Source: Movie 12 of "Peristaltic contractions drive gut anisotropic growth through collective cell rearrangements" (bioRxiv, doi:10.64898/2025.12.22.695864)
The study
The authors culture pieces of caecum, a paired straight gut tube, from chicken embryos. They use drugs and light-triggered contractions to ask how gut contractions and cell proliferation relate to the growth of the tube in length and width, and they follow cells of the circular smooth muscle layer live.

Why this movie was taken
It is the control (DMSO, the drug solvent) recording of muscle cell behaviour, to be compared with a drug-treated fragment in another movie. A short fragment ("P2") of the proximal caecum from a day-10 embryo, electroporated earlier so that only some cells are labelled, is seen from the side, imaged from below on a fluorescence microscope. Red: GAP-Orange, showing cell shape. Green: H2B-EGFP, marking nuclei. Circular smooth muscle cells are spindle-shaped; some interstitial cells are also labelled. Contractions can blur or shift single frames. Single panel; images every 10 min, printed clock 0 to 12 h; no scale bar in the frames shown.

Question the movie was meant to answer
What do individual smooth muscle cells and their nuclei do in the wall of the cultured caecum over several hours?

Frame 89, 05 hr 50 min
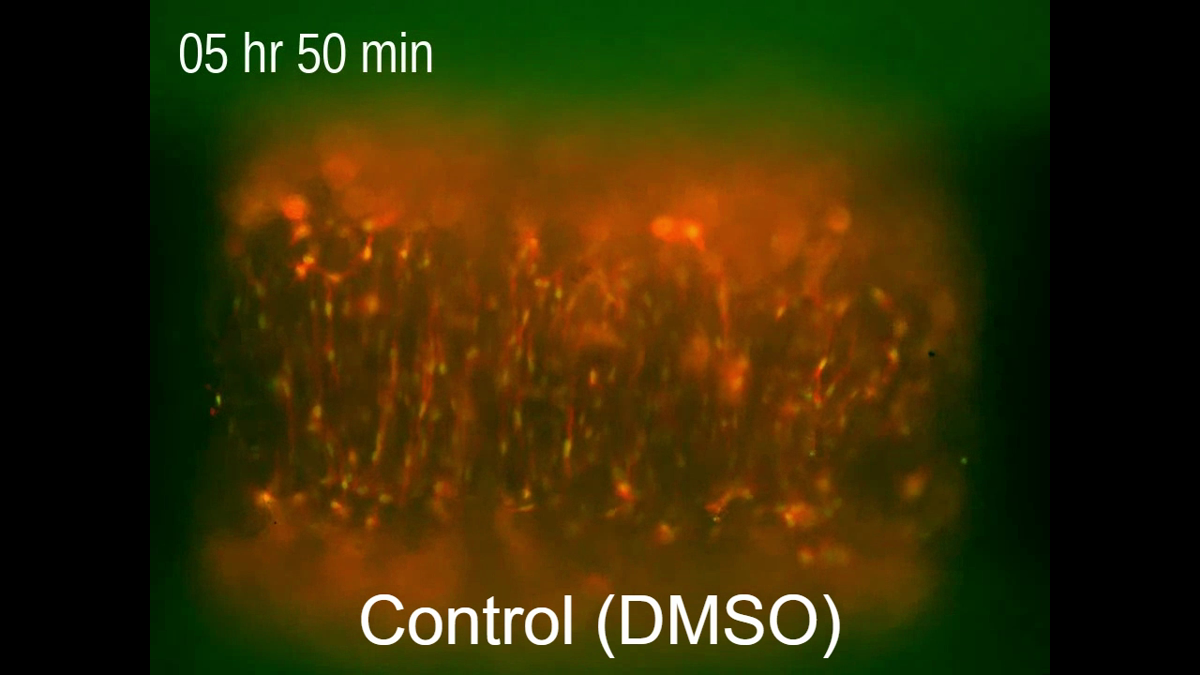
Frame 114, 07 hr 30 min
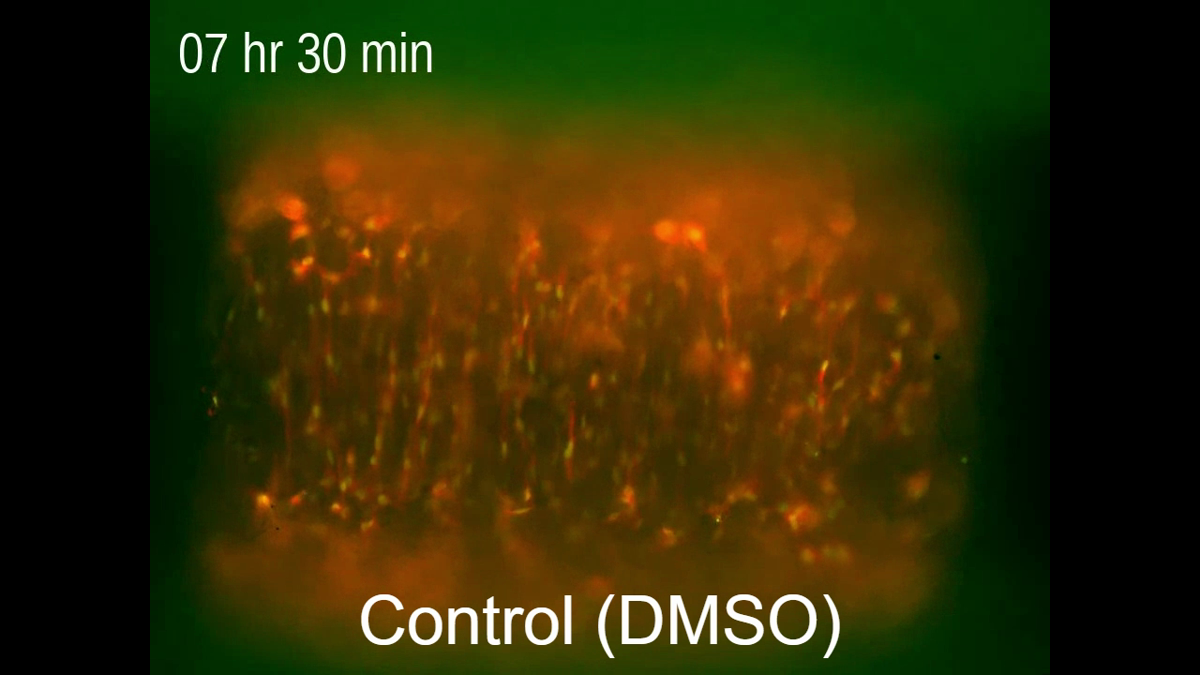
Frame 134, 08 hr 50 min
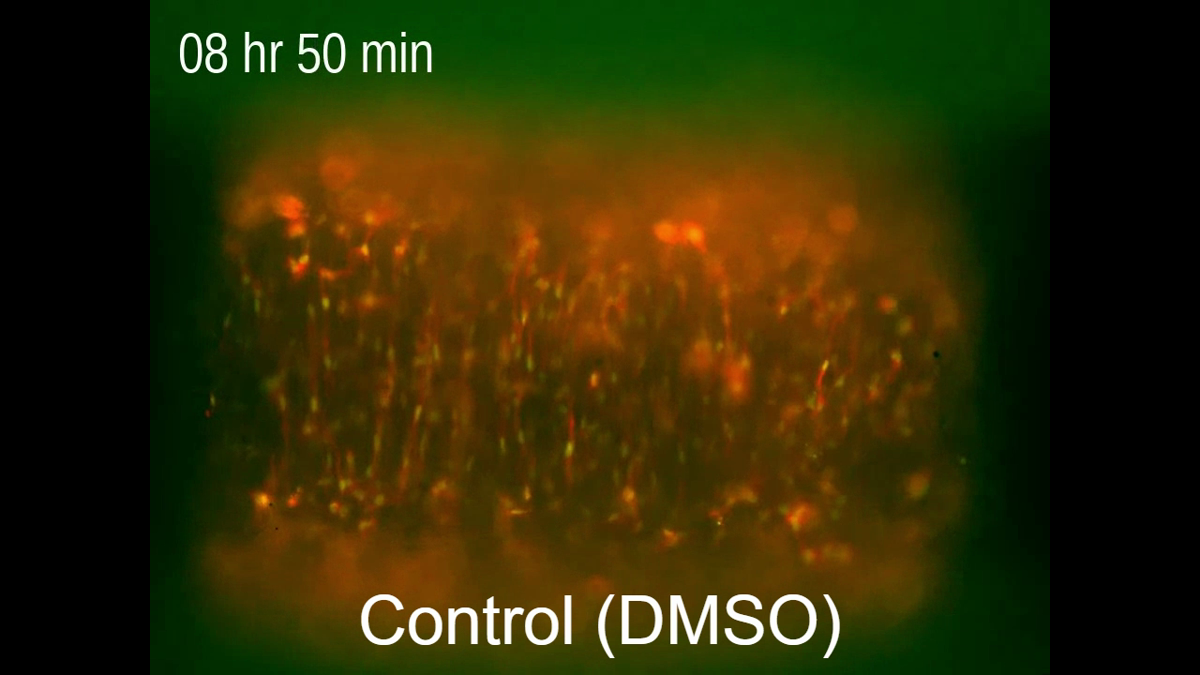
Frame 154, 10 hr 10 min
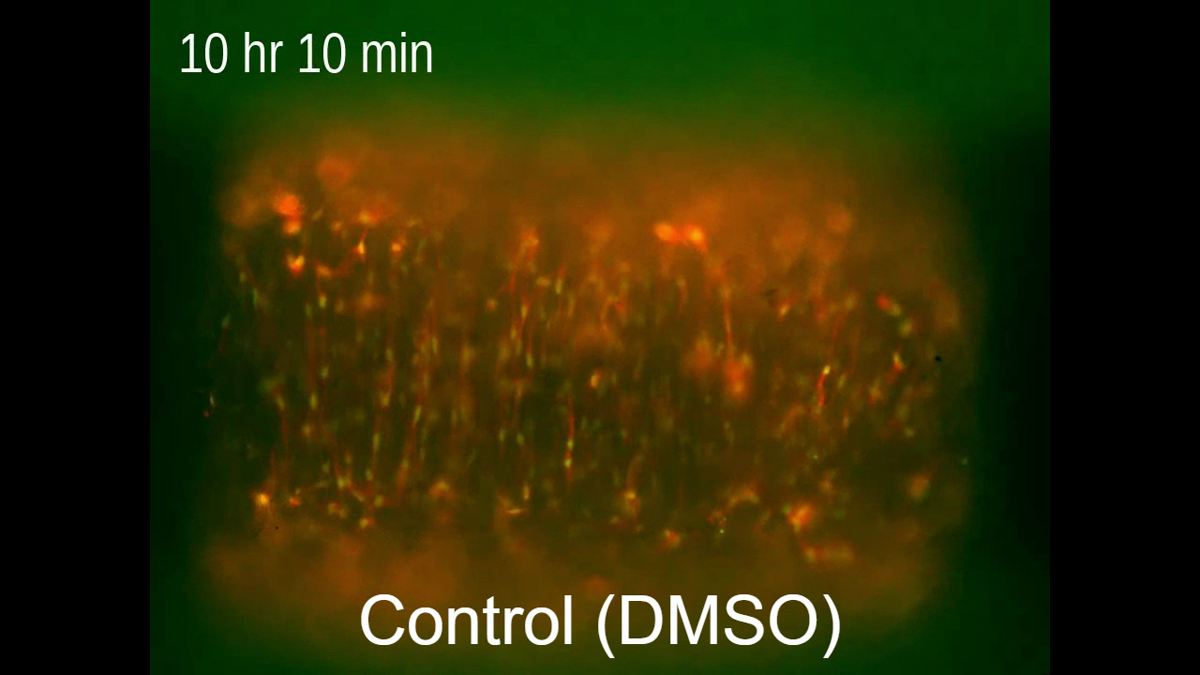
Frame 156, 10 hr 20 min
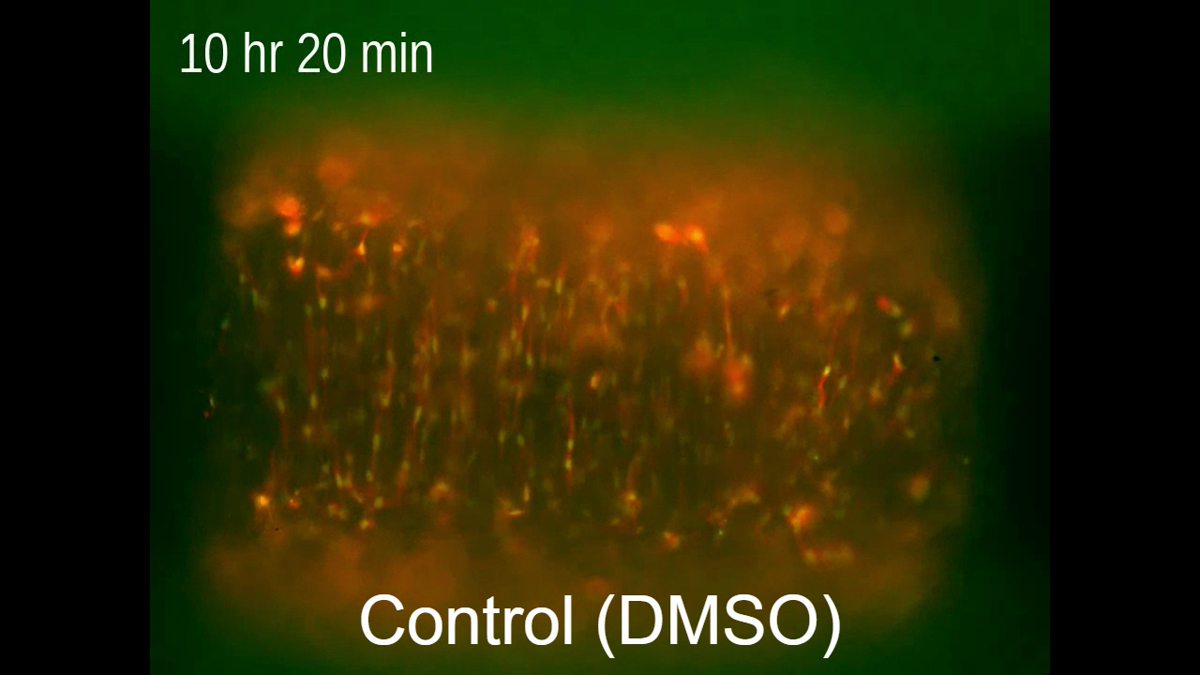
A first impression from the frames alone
Nuclei slide past each other around the girth while keeping their order along the tube. Seen (earlier notes): one pair goes from about three nuclear lengths apart around the girth to level by 10:10 while its axial spacing hardly changes; a tandem pair separates instead. Inference: muscle cells may slip along their long axes inside an aligned layer. Staggered cells that become side by side could convert cells added in the girth into length. Both directions of sliding occur, so no net effect is shown. Nuclear transport inside stationary cells is a real alternative.

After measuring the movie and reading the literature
Two gut muscle nuclei pass each other
In one cultured chick caecum, two neighbouring muscle-cell nuclei on separate tracks move in opposite directions around the girth and pass each other, as expected from the two-way muscle-cell movement the authors already report, while the second pair said to be separating is simply one cell dividing.

The test that would decide the mechanism, following both poles and the nucleus of each neighbour, could not be run: upper poles are hidden and processes overlap. What follows concerns nuclei.

The embryonic gut's circular muscle is a sheet of spindle cells lying around the girth. The first reader saw two nuclei draw level around the girth, and a tandem pair drift apart, and asked whether muscle cells slip past each other and turn girth into length.

One of the two pairs holds. Two nuclei on separate red tracks start 29 px apart at 05:50, are level at about 09:45 and end about 3-5 px apart in reversed order. One moves up, the other down, beside a steady nucleus, so drift is a poor explanation. Their spacing along the tube widens from 14 to 19 px, so it is not constant. The right nucleus overlaps a dim one until about 06:30, which weakens the first hour only.

The other pair is a misreading. One nucleus condenses at 09:30 and splits along its process by 09:40: a circumferential division, apparently the cell in Movie 14.

In automatic, uncurated tracks, relative motion is about twice as large around the girth as along the tube in 224 control pairs; girth order reversed in 6 and tube order in 0. Those six were not checked by eye, and the pair selection makes tube reversals harder to find. The nifedipine fragment shows the same anisotropy in 88 pairs, with 4 girth and 2 tube reversals. There, one pair seen by eye slides from level to staggered, and a second site was unreadable. So opposed sliding, though not a verified pass, is seen without contractions in one fragment.

Evidence against a role in lengthening: gaps open more often than they close, 40 to 25 in control and 28 to 13 in nifedipine. Pairs are not independent, so no bias is claimed.

Whether the cell or only its nucleus moves is undecided. The left nucleus rose 12 px; its lower cell edge rose 2 or 7 px depending on threshold. The offset, about a tenth of a cell, fits the wobble in Fig. 4a.

The source paper already says, of this movie, that these cells move either way around the girth, argues from pole kymographs that whole cells move, finds similar speeds with nifedipine, and shows girth-oriented division. Neighbour passing follows from that. The nearest other paper opened concerns radial movement of tracheal muscle progenitors. What is left is one measured pass and a pairwise description: ordinary, and low in interest.

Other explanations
1. Nucleus shifts inside a fixed cell. For: threshold-12 lower edge nearly fixed. Against: threshold-8 edge moves 7 px; the edge also followed an earlier step (about 467 to 458 px, partly confounded by the jump at 04:10-04:30); pole tracking in the paper. Offset of 5-10 px is roughly 4-8 um, about a tenth of the roughly 66 um cell in Fig. 4a, inside its plotted wobble. 0.3 for the left cell; undecided for the right.
2. Division. Tandem pair: 0.98. Converging pair: different tracks, no condensation; <0.05 that the two are sisters. The dim partner of the right nucleus as its sister: about 0.1.
3. Drift, rolling or depth parallax. Opposite motion beside a steady neighbour speaks against. No z-data to exclude all parallax. About 0.05.
4. Identity error from overlap before 07:00. About 0.07.
5. Sliding converts girth into length. Not supported: gaps trend to opening, not closing, in DMSO (40 vs 25) and more in nifedipine (28 vs 13; mean +4.0 +/- 1.4 px), a check. One fragment each and non-independent pairs, so no bias is established either way. <0.1.

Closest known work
Nearest: source preprint 10.64898/2025.12.22.695864 (opened). Same movie, bidirectional circumferential movement, girth-oriented division. Left as new: only a measured passing of one neighbour pair, and pairwise relative motion.
PMC6053463 (opened at matching passages): mouse tracheal smooth muscle progenitors migrate radially toward the epithelium; intercalation proposed, not directly shown. Different axis, organ and stage.
PMC8222382 (opened at matching passages): live circumferential alignment of enteric neural crest in mouse gut. Same axis, different cells.
PMC8664829 (opened, my search words found no match; abstract): muscle force promotes gut lengthening; no cell sliding found.
PMC8206791 and PMC4251826 (abstracts only): contraction shaping the enteric nervous system; fly renal tubule intercalation around the circumference.

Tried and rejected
Tandem pair as separating neighbours: it is one mitosis. Sliding as a girth-to-length converter: gaps do not close on average. Nuclear shift inside a fixed cell: threshold-dependent, not decided. Nucleus-versus-tip reading of 24 of 28 movers: processes overlap too much. Nifedipine pass near x=710, y=456: unresolved cluster, dropped. Absolute speed comparison between Movies 12 and 13: scale and label differ, and nifedipine detections fall from 183 to 124 per frame. My earlier wording "no net bias" and "lower edge nearly fixed" is withdrawn. No tool calls remained for further tests.

